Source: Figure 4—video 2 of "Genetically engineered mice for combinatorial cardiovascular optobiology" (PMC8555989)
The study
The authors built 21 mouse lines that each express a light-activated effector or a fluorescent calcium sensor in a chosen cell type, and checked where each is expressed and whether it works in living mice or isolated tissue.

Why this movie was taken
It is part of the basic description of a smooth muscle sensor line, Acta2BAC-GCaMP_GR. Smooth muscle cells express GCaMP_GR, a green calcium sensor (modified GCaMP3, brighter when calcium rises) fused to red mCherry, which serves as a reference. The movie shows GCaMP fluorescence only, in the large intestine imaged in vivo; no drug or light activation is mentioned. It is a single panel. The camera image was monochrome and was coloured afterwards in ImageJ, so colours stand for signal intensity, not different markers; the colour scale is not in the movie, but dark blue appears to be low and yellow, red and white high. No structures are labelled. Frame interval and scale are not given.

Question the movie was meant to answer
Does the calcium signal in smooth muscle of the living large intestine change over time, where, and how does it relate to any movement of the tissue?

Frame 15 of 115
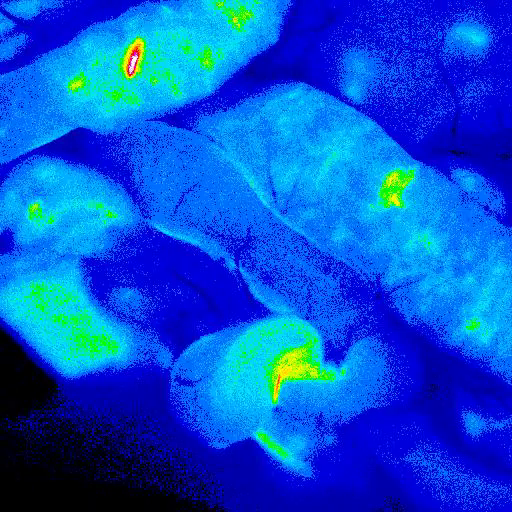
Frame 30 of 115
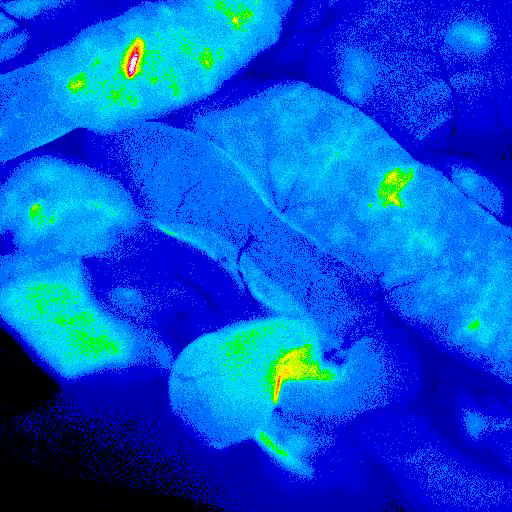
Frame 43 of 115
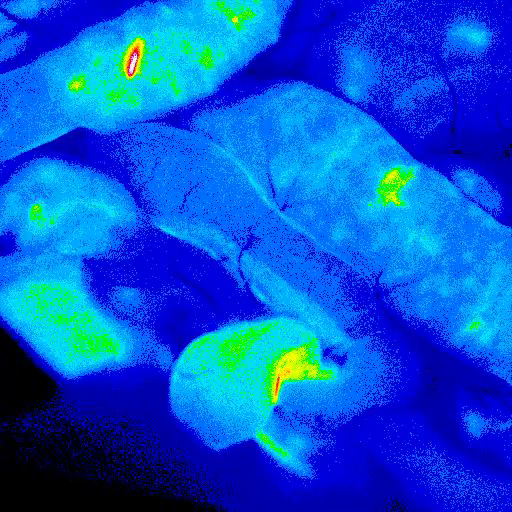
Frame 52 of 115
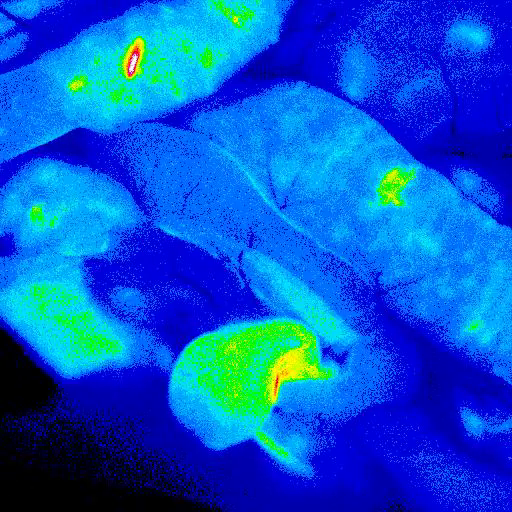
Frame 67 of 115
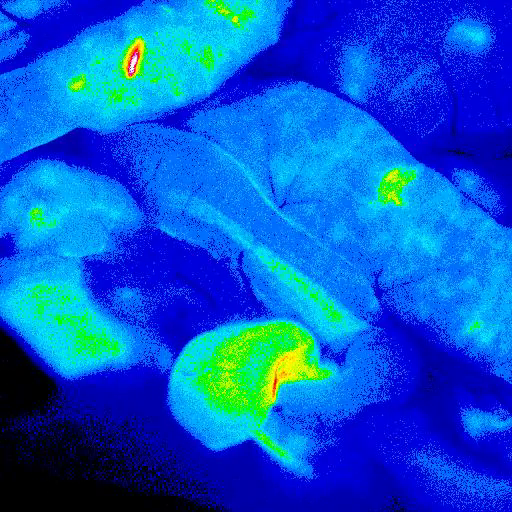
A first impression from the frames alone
Active zone drifts across the bent loop's wall, and recovery is ordered too. Frames: GCaMP signal is first strongest in the upper wall (about 14-43), extends down the middle wall from 46, and fills most of the wall by 56-62. During recovery the upper wall and shoulder fade first, while the lower middle wall stays raised (72-82) and the last excess hugs the lower fold edge (85-91). So the transient the notes called nearly simultaneous has an order across the tube in its early rise and its fall. Knowledge: circular smooth muscle is electrically coupled and can conduct around the circumference. Inference: a slow circumferential front with a long plateau, rather than a whole-loop switch. Slight early sliding of surface vessels contributes little because the contour is nearly still after about 46.

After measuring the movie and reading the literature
Gut loop lights up in two steps
In one contraction of a living mouse's gut, the calcium signal crept across the upper half of a bent loop, then rose almost together over most of the wall, before fading with little order.

Smooth muscle contracts when its calcium rises, and coupled cells can pass that activity on. The first reader saw the bright zone in a bent gut loop drift from upper to lower wall and proposed a slow front around the tube with an ordered recovery. The tests that would settle this, the mCherry ratio and a coupling blocker, cannot be run here, and the movie holds one event in one animal.

The staggered rise is real in the green signal. Half-rise runs from frame 16 in the upper arc to 24-34 in the upper and left wall and 44-49 in the middle and lower wall. Over 84 blocks it follows position (rho 0.78), while other loops stay flat. A vessel moves 8 pixels until about frame 60. Such motion is too small to make most of the rise, but could make it in the upper arc.

The rise is not one smooth front. The steepest rise falls into two groups: 38 of 84 blocks at frames 9-28 and 44 of 84 at 45-56. A separate late peak is present in 67 of 84, and both peaks in 49 of 84; 12 have only the early one and 5 neither. Following the vessel gives both in 50 of 81. I first counted the late step in all 84, but that test was too loose. The straight segment next door also has repeated rate peaks at 33 of 71 sites, so the double rise is not special by itself, and on the left the loop's timing is graded. The early part moves mainly from inner arc to outer edge.

All regions peak near frame 61. Recovery is weakly ordered (rho 0.36). Upper and lower wall match if measured against the end level, but the lower wall lags if measured against the start, because it does not return fully. The long tail at the fold edge sits beside a moving bright fold.

What is seen is a slow sweep and a later fast rise over most of the wall. Cause, muscle layer and conduction are untested. 'Circumferential' is unproved, since the tube bends; the straight segment does show a front crossing it from frame 15 to 70.

The source reports a calcium wave in longitudinal muscle and its supplement shows this loop unmarked, with later panels hinting that the order may not repeat. The nearest paper opened maps ordered calcium waves in embryonic mouse gut. Only the two-step timing in one loop is left as new, so interest is modest.

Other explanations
1. Two muscle layers in turn. For: two rate peaks at the same place in 49 of 84 blocks; the paper assigns the signal to longitudinal muscle. Against: layers are not resolved. About 25%; compatible with the main account.

2. A second wave from the hidden side or neighbour. For: part of the adjacent segment also rises fastest at f44-52. Against: no second origin seen. About 30%; compatible.

3. Movement, rotation or thickening. For: 8 px motion during the rise; upper arc A and fold edge I are open to it. Against: shift bounds for B-J; authors say mCherry stayed constant, data not shown. Thickening is not tested. About 15% as main cause.

4. One continuous front with varying speed. For: graded half-rise on the left, 12 of 84 blocks early only, 18 late only. Against: 49 of 84 rise twice. About 20%.

5. Lamp, colour table or compression. Against: other loops flat; regions at different grey levels step together. Under 5%.

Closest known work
Nearest: PMC11458798 (opened). Embryonic mouse gut with GCaMP6f; waves spread quickly round the circumference, slowly along the gut, and the abstract says CaV1.2 and gap-junction blockers abolish them. Same: ordered calcium spread in gut muscle. Differs: embryonic explants, circular layer, no slow sweep followed by a surge in the passages read.

PMC8555989 (opened, source): reports the wave and shows panels; not the loop's timing.

PMC7806270 (opened): adult mouse proximal colon, Acta2-RCaMP1.07 with pacemaker-cell calcium. Same: rhythmic propagating activity. Differs: ex vivo, microscopic field.

PMC10933420 (opened): pig jejunum slow-wave pacing, including circumferential pacing. Electrical, different organ and species.

PMC8520224 (not opened; abstract): electrical mapping of human distal colon.

Left as new: only the two-step timing in one loop. Ten searches found no match; older guinea-pig wave studies are recalled, not retrieved, and may cover it.

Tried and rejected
'Every block shows the second step' (84 of 84): my own first reading, withdrawn; with a separate peak required it is 67 of 84 late, 49 of 84 both.
Double rate peak as specific to the loop: rejected, 33 of 71 straight-segment sites have two or more.
A clear pause: not kept, the left side is graded.
Constant-speed front: not favoured, steepest-rise times are bimodal.
Strong upper-to-lower recovery order: not supported end-referenced; start-referenced moving regions lean towards it.
Motion over by f46: rejected.
Lamp, splice, colour table: rejected.
Motion alone: unlikely for B-J, open for A and I. Vessel tracks with correlation below about 0.6 were not relied on.

